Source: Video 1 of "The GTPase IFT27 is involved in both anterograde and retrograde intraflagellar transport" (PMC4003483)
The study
The authors ask what IFT27, a Rab-like small GTPase that belongs to the IFT-B protein complex, does in the flagellum of the parasite Trypanosoma brucei. They use tagged proteins, inducible RNAi and mutated versions of IFT27.

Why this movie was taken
It is part of the first description of where IFT27 is in normal cells, before any depletion. It shows a live procyclic, wild-type cell expressing IFT27 with GFP fused to its N-terminus (GFP::IFT27); the cell's own IFT27 is also present. The grey-scale signal is GFP fluorescence: brighter means more tagged protein. Single panel, time-lapse epifluorescence, room temperature. The caption gives one frame every 250 ms for 30 s; many frames in the file are repeats, and it may not cover the full 30 s. The first frame is nearly black with a grey band at the bottom, possibly a video transition (not explained). No clock or scale bar is visible in the frames supplied.

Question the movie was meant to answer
Where is GFP::IFT27 in a live cell, and does its distribution change over time?

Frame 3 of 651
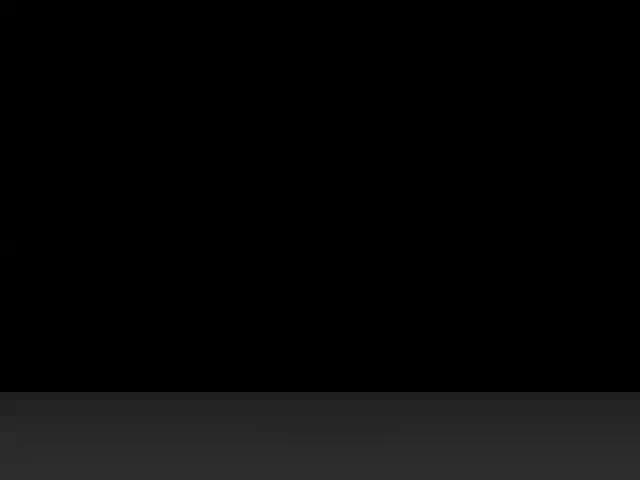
The system is a procyclic *Trypanosoma brucei* cell, the insect-stage parasite, and its single motile flagellum. From other work, the flagellum grows from a basal body, emerges through the flagellar pocket toward the posterior of the cell, and runs attached along the body to a tip at the anterior end. Flagella make no protein of their own, so building blocks must be imported. Intraflagellar transport (IFT) does this: kinesin-2 motors carry trains of IFT-A and IFT-B complexes along the axoneme to the tip, and an IFT dynein brings them back, at micrometres per second in trypanosomes.

IFT27 is an unusual IFT-B member because, as a Rab-like GTPase, it could act as a GTP/GDP switch. The GFP::IFT27 signal tests whether it travels with the trains. If it does, we would expect a pool at the flagellar base and particles moving both ways along the flagellum; a freely soluble protein would look diffuse, and a structural one would stay put. The cell's own IFT27 is still present, so this shows location, not need.

The cell's state cannot be read yet: the frame is black with a featureless band, probably a video transition, so the missing signal does not mean IFT27 is absent.

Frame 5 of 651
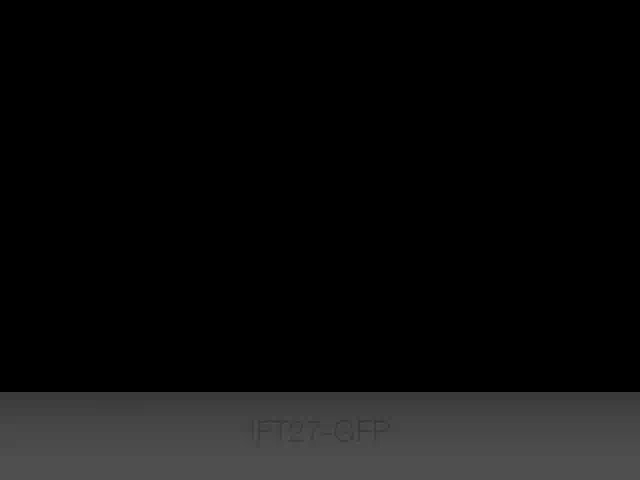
The trypanosome is still not visible, so this interval tells us nothing about where GFP::IFT27 is or whether it moves. The brightening belongs to a title band fading in with the label "IFT27-GFP", not to GFP fluorescence, which supports the earlier reading of a video transition.

The label's word order could suggest a C-terminal tag, but the background places GFP at the N-terminus of IFT27. That matters for interpretation: in crystal structures of the *Chlamydomonas* proteins, the C-terminal part of IFT27 helps bind its partner IFT25, so an N-terminal tag probably leaves that contact freer. Whether the tagged GTPase does join IFT trains in this cell remains to be seen once the flagellum appears.

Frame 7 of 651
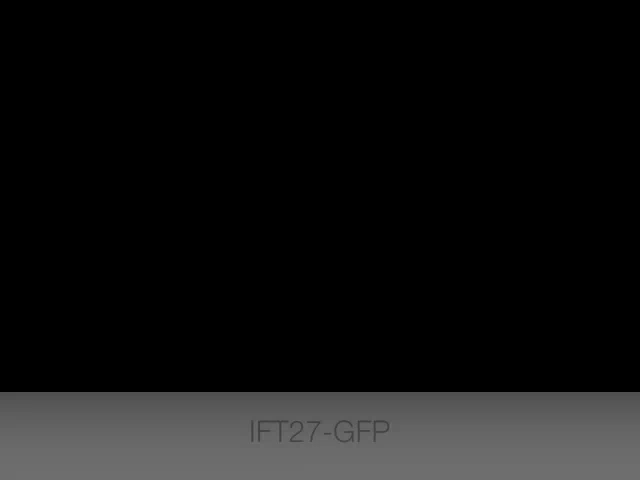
The trypanosome and its flagellum are still out of view, so GFP::IFT27 cannot yet be located, at the flagellar base or along the axoneme, and nothing can be said about its transport. Only the title band has brightened further, and because the area where the cell should appear stays uniformly black, this change carries no information about the amount of tagged protein.

The blank interval also should not be counted as time in the cell's life: IFT trains known from other work move micrometres within a second, but no such movement can be inferred from a title fade. The test remains the same as before: once the cell appears, does the tagged GTPase travel along the flagellum as discrete particles, or sit still or diffuse?

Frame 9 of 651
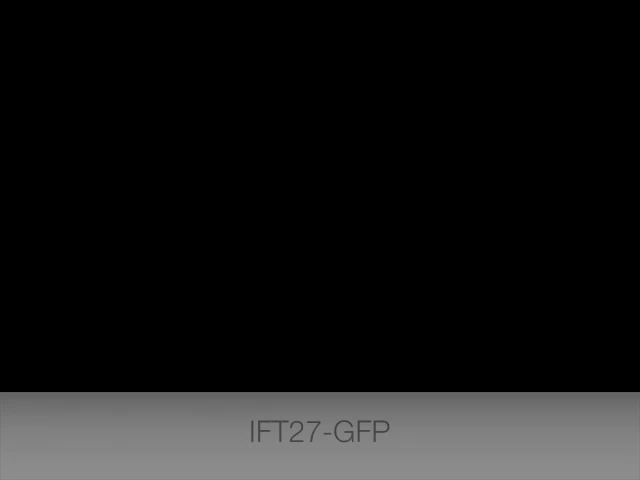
The trypanosome has still not appeared, so this interval adds nothing about where GFP::IFT27 sits or whether it moves along the flagellum. Only the title band keeps brightening, while the area above it stays black, without even the faint haze of cell body or medium that epifluorescence usually records. The blank is therefore best read as the absence of an image, not as a cell lacking the tagged GTPase, and the question of whether IFT27 travels with the IFT trains stays open.

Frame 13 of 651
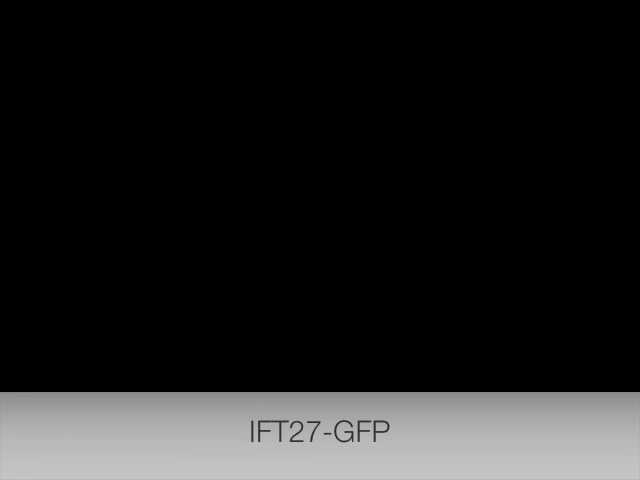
The trypanosome is still out of view, so GFP::IFT27 cannot be placed in the flagellum, at its base or in the cell body, and its movement remains untested. Only the title band has brightened, and the image area stays uniformly black, so nothing here reports a change in the tagged GTPase.

When the cell does appear, the caption's sampling of one frame every 250 ms should suit the question: at the micrometre-per-second speeds known for trypanosome IFT, a train would shift by roughly half a micrometre or more between recorded frames, enough to follow along a flagellum about 20 µm long. Because the file repeats many frames, a particle that seems to pause for a few of them need not have stopped on the axoneme.

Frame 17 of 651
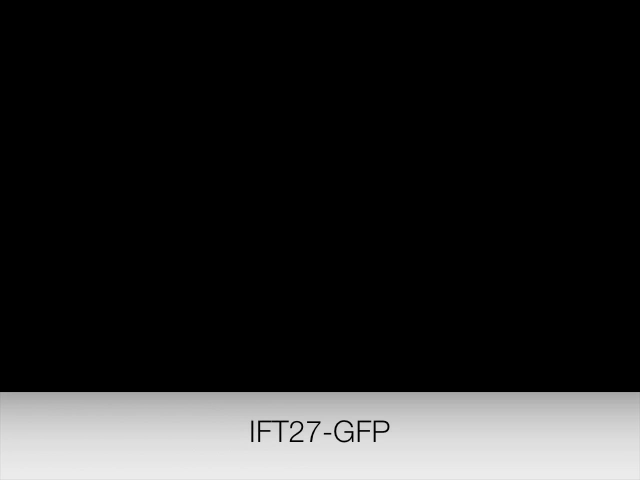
The trypanosome has still not come into view, so this interval shows neither where GFP::IFT27 sits nor whether it moves along the flagellum. Only the title band has brightened, and it now looks close to fully faded in, while the image area stays uniformly black; the tagged GTPase has not visibly changed because no cell is being shown.

Once the cell appears, moving particles alone would show that some GFP::IFT27 is carried along the flagellum. They would not show that it rides in the IFT-B complex, since a single-colour movie has no second IFT protein to compare with; speed and two-way travel matching known trypanosome IFT would make that the likely reading. Nor would they reveal whether the travelling IFT27 is bound to GTP or GDP, which is a question for the mutated versions used elsewhere in the study.

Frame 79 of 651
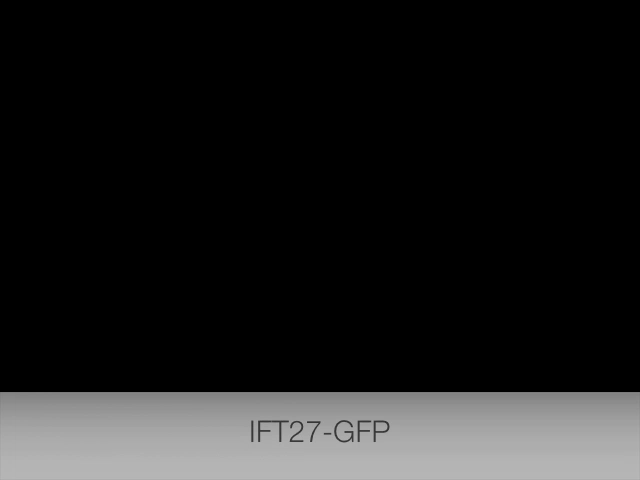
The trypanosome is still not shown, so GFP::IFT27 cannot yet be placed at the flagellar base, along the axoneme or in the cell body, and its movement remains untested. The title band is now dimmer than before while the image area stays uniformly black, so the title is probably fading out. This dimming must not be read as photobleaching or as loss of the tagged GTPase from the cell.

The live recording probably follows. A cell that enters it already glowing would then be showing a steady state: any bright base or moving particles would reflect traffic under way before filming began, not IFT27 starting to enter the flagellum at that moment.

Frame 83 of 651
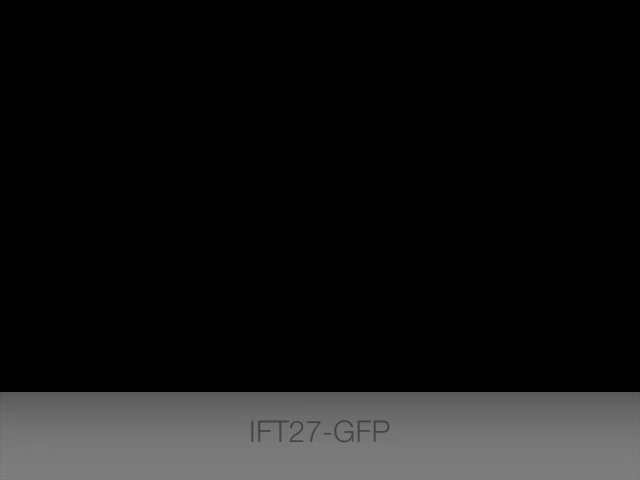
The trypanosome is still out of view, so nothing can yet be said about where GFP::IFT27 sits or whether it moves along the flagellum. The title band has dimmed steadily while the image area stays uniformly black, which strengthens the earlier reading that the title is fading out; the tagged GTPase itself is not being reported on.

If the recording fades in the same way, the first rise in GFP signal should be discounted too, because it would not mean that the cell is making more GFP::IFT27 or loading more of it into the flagellum. Only changes in position, such as particles shifting along the axoneme relative to the flagellar base, would be safe evidence of transport during such a fade.

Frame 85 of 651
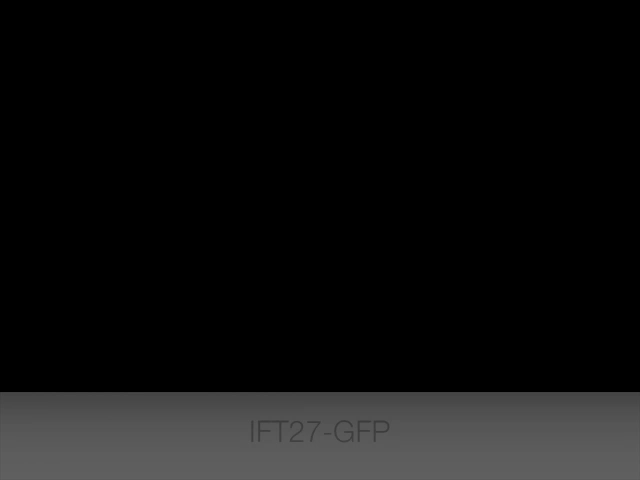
The trypanosome has still not appeared, so GFP::IFT27 cannot be placed at the flagellar base, along the axoneme or in the cell body, and its movement remains untested. Only the title band has dimmed further while the image area stays uniformly black, which fits the fade-out already inferred and reports nothing about the tagged GTPase.

When the flagellum does come into view, its orientation will have to be settled before any direction of travel is named. A steady bright pool at one end would probably mark the base, where IFT proteins concentrate in trypanosomes and other flagellated cells; particles leaving it would then be anterograde, and those returning to it retrograde. Without that landmark, two-way movement could be recognised but not assigned to kinesin-2 or dynein.

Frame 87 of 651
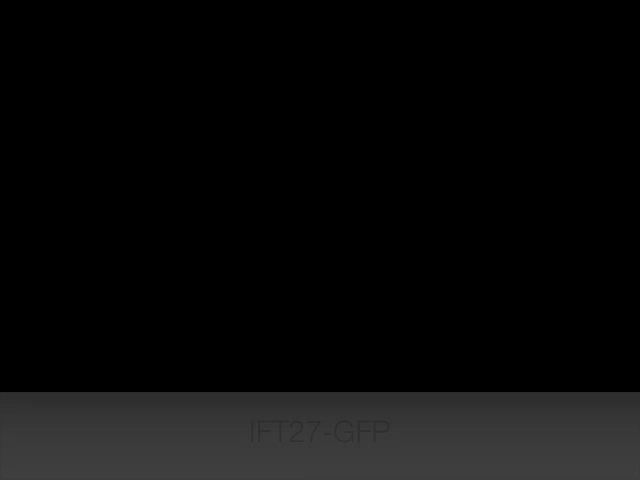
The trypanosome is still not shown, so GFP::IFT27 cannot be placed in the flagellum or cell body, and its transport remains untested. The title band and its label have dimmed almost to nothing while the image area stays uniformly black, so the fade-out is nearly complete and says nothing about the amount of tagged GTPase.

One further caution applies once the cell appears. A procyclic trypanosome's flagellum beats, and from other work the wave usually runs from tip to base, so a spot fixed on the axoneme could shift because the flagellum itself bends or the cell drifts. Transport by IFT motors would instead change a particle's distance from the flagellar base, measured along the flagellum, and that is the displacement to look for.

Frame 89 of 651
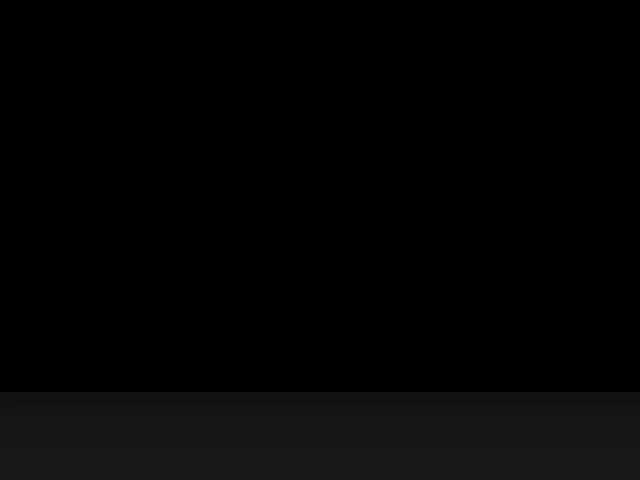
The trypanosome has still not come into view, so the location of GFP::IFT27 and its movement along the flagellum remain untested. The title's label has now vanished and its band is almost black, while the image area is unchanged. The fade-out is therefore essentially finished, and the tagged GTPase has not been reported on at all.

When the cell appears, the number of flagella will be worth checking. From other work, a trypanosome keeps its old flagellum while building a new one beside it before division, so a dividing cell could show two basal pools and two sets of tracks. Two bright spots at the posterior end of the flagellar region would then probably mean two flagellar bases, rather than IFT27 splitting into separate pools within one flagellum.

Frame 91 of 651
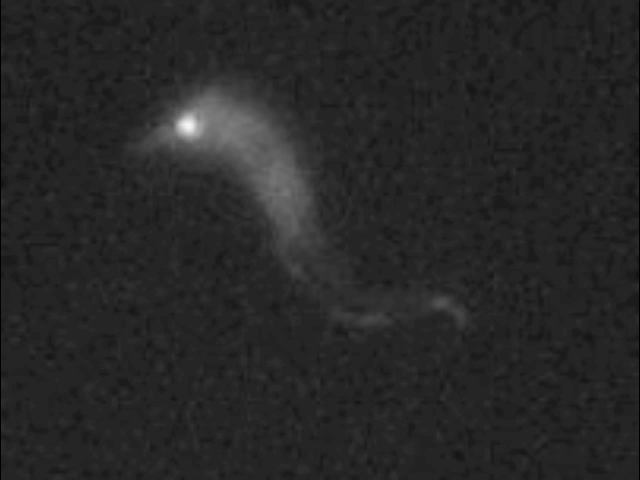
The trypanosome now appears with GFP::IFT27 already distributed in three places. Most concentrated is a single compact spot close to one end of the cell, probably the pool at the flagellar base where IFT proteins wait to be loaded or return. A short, faint taper beyond it fits the posterior end of the cell, so the flagellum would run the other way, toward the thin anterior end. There, separate elongated patches and a brighter curved stretch near the far end suggest IFT27 inside the flagellum, perhaps in IFT trains, although uneven focus could also break up the signal.

The cell body carries a diffuse haze, probably a cytoplasmic pool of tagged protein, with some autofluorescence possible. One spot suggests one flagellum, unless two bases lie too close to resolve.

The cell cuts in abruptly, so the fade-in I anticipated did not occur. Transport still needs later frames.

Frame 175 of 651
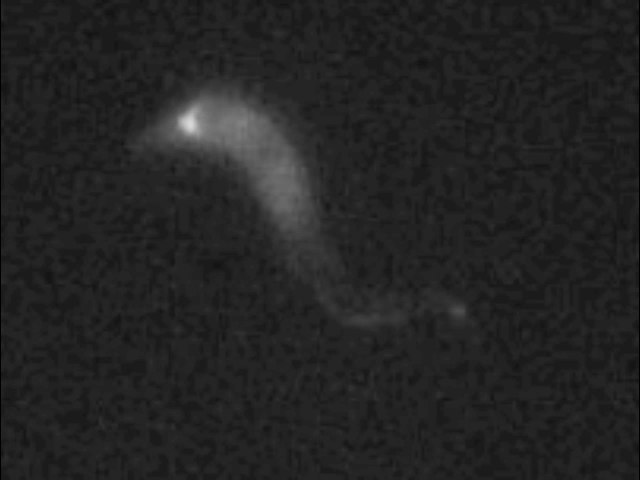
GFP::IFT27 is now being carried along the flagellum toward its tip, probably on IFT trains driven by kinesin-2. A patch that was already beyond the anterior end of the body advances at a steady pace into the tip region early in the interval, so a delivery was under way when the cell came into view. In the second half, an elongated streak brightens where the flagellum runs beside the narrowing anterior cell body, then lies progressively farther from the base until it has rounded the bend into the distal stretch. The cell holds almost the same shape and the basal spot stays put, so bending or drift cannot easily explain this, and the movement weakens my earlier alternative that uneven focus broke up the signal.

The basal pool persists, as expected if loading and return roughly balance. Its less rounded outline at the end could reflect rearranging material or a slight tilt. At the tip, the curved patch has become a small terminal spot, possibly cargo gathering before turnaround; return traffic is not clearly resolved.

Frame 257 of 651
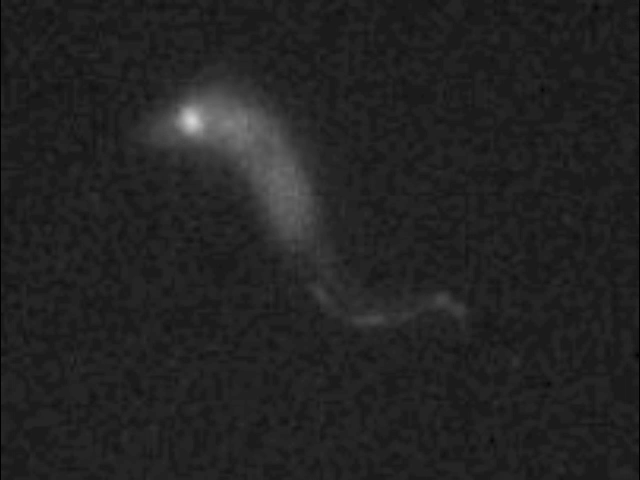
The flagellum carries successive loads of GFP::IFT27 toward its tip, so the traffic is recurrent, as expected of IFT trains. The streak in the flagellar stretch beyond the cell body moves distally and gathers into a bright spot just short of the tip, where the signal then weakens. Meanwhile a new streak appears beside the narrowing anterior body and advances to the stretch the first had occupied, covering about a quarter more distance per recorded step than the first; a fainter one follows close behind. Cell shape barely changes, so motor transport, probably by kinesin-2, still fits best, and the unequal pace fits separate trains better than a shared shift of the whole flagellum.

Early on, the basal pool extends a short arm into the region of the cell body, then becomes compact again. This could be material entering the flagellum, though tilt or focus remains possible. Haze hides the path beyond it, so no later streak can be traced back to that arm.

The earlier terminal spot fades before the next load arrives, which fits unloading or turnaround. Return trains, often smaller and fainter in trypanosomes, are not resolved at this sampling.

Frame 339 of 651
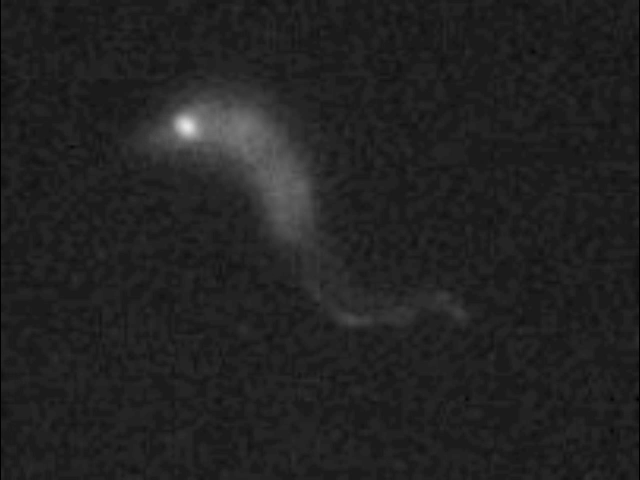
The flagellum sends another load of GFP::IFT27 toward its tip. As the earlier streaks pass into the distal stretch, a new one emerges where the bright cell body gives way to its thin anterior end, then advances around the bend in fairly even steps. The bend itself barely changes, and steady one-way progress is hard to get from diffusion, so anterograde IFT trains remain the best explanation.

The earlier material collects near the tip, which brightens into an elongated patch mid-interval and then dims before the new train arrives. This second cycle of arrival and loss supports turnover at the tip rather than lasting storage, as expected if trains come apart there and IFT27 is returned. As the tip dims, a faint patch appears between it and the new train; it could be returning IFT27 or a weak outgoing train, and these frames cannot decide.

The basal pool stays compact and bright despite this repeated export, so it is probably large relative to each train, replenished, or both.

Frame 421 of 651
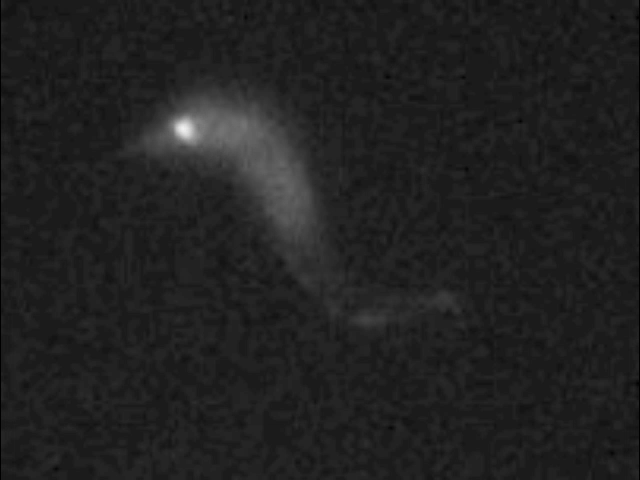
The flagellum completes another delivery of GFP::IFT27 while the next is already under way. The train that was rounding the bend moves through the distal stretch and merges with the tip signal. Before it has fully arrived, a thin new streak appears along one edge of the narrowing anterior body, where the attached flagellum should run, and advances to the bend the first had left. Two loads therefore share the axoneme, which fits IFT trains launched repeatedly from the base rather than one train shuttling back and forth.

The tip patch stays bright and nearly still while the new train advances, then dims, a third rise and fall there. Its lingering suggests that IFT27 pauses at the tip, probably while trains are remodelled for return by dynein. Dimming could also include focus change, and the faint link between tip and new train does not show a direction, so retrograde transport remains unproven here.

The basal pool is still strong, again showing no obvious depletion.

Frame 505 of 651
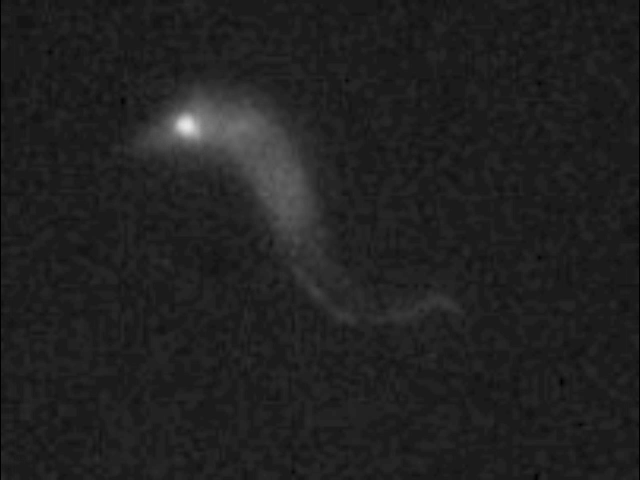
The flagellum is now carrying GFP::IFT27 loads in closer succession, so several anterograde trains probably share the axoneme. The train at the bend advances to the tip region, while a second follows its path from the thin anterior body edge, through the distal stretch, to the tip. Before that second load arrives, another signal appears near the bend, then a compact spot further back, beside the cell body. By the end, a long streak runs from there into the bend, probably the spot advancing and spreading along its track, or two trains too close to resolve. The fainter signal continuing almost to the tip could be trains overlapping or more flagellum in focus.

The tip receives these loads without building up a lasting bright deposit, which again fits turnover, with IFT27 released or sent back. No patch can be followed toward the base, so dynein-driven return remains unproven. The basal pool stays bright, still consistent with resupply or a large reserve.

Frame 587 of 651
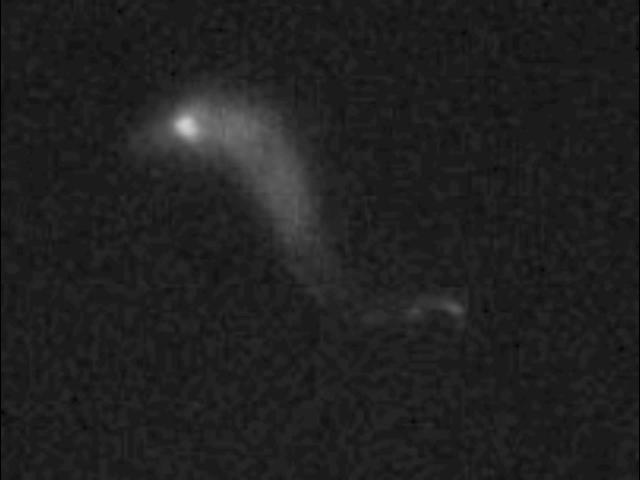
The flagellum clears its closely spaced GFP::IFT27 loads toward the tip, with little new material seen following them. A leading load brightens the tip early on and the tip then dims about midway, a short turnover like the earlier ones; the next faint loads bring it up again to a bright arc. The long streak shifts off the anterior body edge and around the bend behind them, and by the end it is probably the spot just behind the arc, still on its way. The proximal stretch is then almost empty, apart from a faint signal along the body edge that does not develop into a clear train. This supports the overlapping-trains reading: more flagellum in focus would not empty from base to tip.

The apparent gap suggests trains leave the base irregularly, although haze could hide a weak one. The terminal arc shows that IFT27 can accumulate briefly when arrivals outpace release or return. Retrograde trains still cannot be followed.

The basal pool remains the brightest site, so the lull is probably not due to a shortage of IFT27. Its slight flicker and elongation may reflect focus or tilt.

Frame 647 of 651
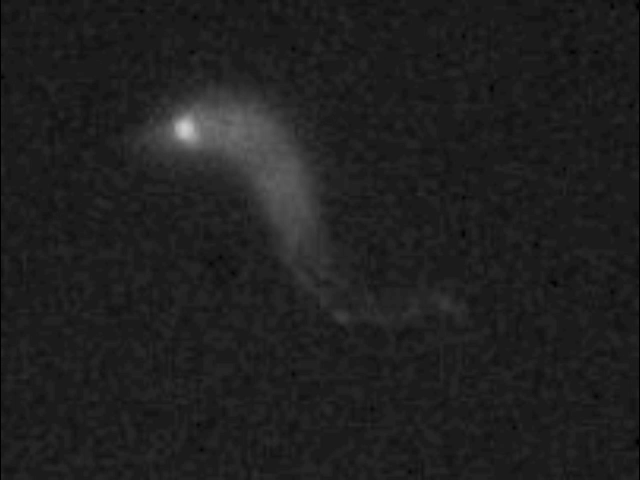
The flagellum ends its lull with another, fainter load of GFP::IFT27 while the tip clears the previous one. A thin streak appears along the edge of the narrowing anterior body, advances in small, fairly even steps, and reaches the bend as a compact spot. This is the same route and direction as the earlier anterograde trains, so the gap in my last note was a pause in supply, not an end to export.

Meanwhile the bright tip arc shortens and then fades to a faint patch, answering whether it would turn over. The basal pool stays bright, so bleaching alone is unlikely to explain the tip's loss; disassembly and return probably do, with some focus change possible. Faint signal between bend and tip cannot be assigned a direction, so retrograde transport stays unresolved here.

Overall, the cell keeps a persistent basal pool, a probable cytoplasmic pool and a moving flagellar fraction of GFP::IFT27, as expected if the tagged protein rides IFT trains.

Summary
The trypanosome supplies its flagellum by IFT, in which motors carry protein trains from the base to the tip and back. Frames 3–89 show only a title, so the biology starts at frame 91. From there the file holds 75 distinct images, each shown for 7–8 frames; at the stated 250 ms per image this is about 19 s of the cell's life. From frame 91, GFP::IFT27 forms a bright spot, probably the flagellar base pool, with haze in the cell body and patches along the flagellum. By frame 175 (about 3 s), one patch has reached the tip region and a streak has moved from the narrowing anterior body around the bend. Further streaks follow the same route through frames 257, 339 and 421, while cell shape barely changes, so anterograde transport, probably by kinesin-2, fits best. The tip brightens and dims repeatedly, which suggests turnover. Loads come closer together by frame 505, nearly cease by 587, and a fainter one reaches the bend by 647. The basal spot keeps nearly the same brightness throughout, so export is probably balanced by return or resupply, or drawn from a large reserve.

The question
The movie answers the question clearly for location and change, but only partly for the kind of transport. From frame 91 to 647, GFP::IFT27 is concentrated in a steady spot consistent with the flagellar base, is present along the flagellum to its tip, and probably has a cytoplasmic pool. Its flagellar distribution changes: at least eight loads can be followed tipward, spread across every interval from 91 to 647, while the basal spot stays put. There is no scale bar, but if the flagellum is about 20–22 µm long and each image is 250 ms apart, the loads move at very roughly 2–4 µm/s, in the range of or somewhat above the 2.4 µm/s reported for anterograde IFT52 in trypanosomes at 27 °C (PMC4015504). This is expected if IFT27 rides anterograde IFT trains. Retrograde movement was never resolved. That does not argue against it, because retrograde trains in trypanosomes are smaller and about twice as fast (PMC4015504), and trains that faint would be lost in the noise at this sampling. Without a second IFT marker, membership of the trains is inferred. Frames 3–89 contribute nothing.

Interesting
1. The tip gains and loses signal in cycles (175–257, 257–339, 339–421, twice between 505 and 647). IFT27 may pause there while trains are remodelled; in trypanosomes IFT proteins spend 3–4 s at the tip on average (PMC4015504), similar in scale to these cycles. I am moderately sure, since focus could contribute. Photobleaching the distal flagellum and imaging faster, or depleting IFT dynein, would test this.

2. Trains are irregularly spaced and unequal in pace. Some pass the bend within about a second of each other (219–257 and 407–445), while more than 3 s separate the last two clear ones, and the fastest cover roughly half as much again per image as the slowest. Release from the base may be bursty, or trains may carry variable amounts of IFT27. I am fairly sure of the uneven signal but unsure of its cause, because haze could hide weak trains. Kymographs from many cells, with a second IFT-B protein in another colour, would separate these.

3. The cell body is diffusely bright from frame 91 to 647. Some IFT27 may be free of trains, perhaps as a reserve or because extra tagged protein exceeds available partners. The YFP-tagged IFT27 cell before RNAi induction in the paper's Video 2 has a similar haze, but that is not an untagged control. I am unsure, as autofluorescence and out-of-focus light may contribute. An untagged control, tagging at the endogenous locus and cell fractionation would test this.

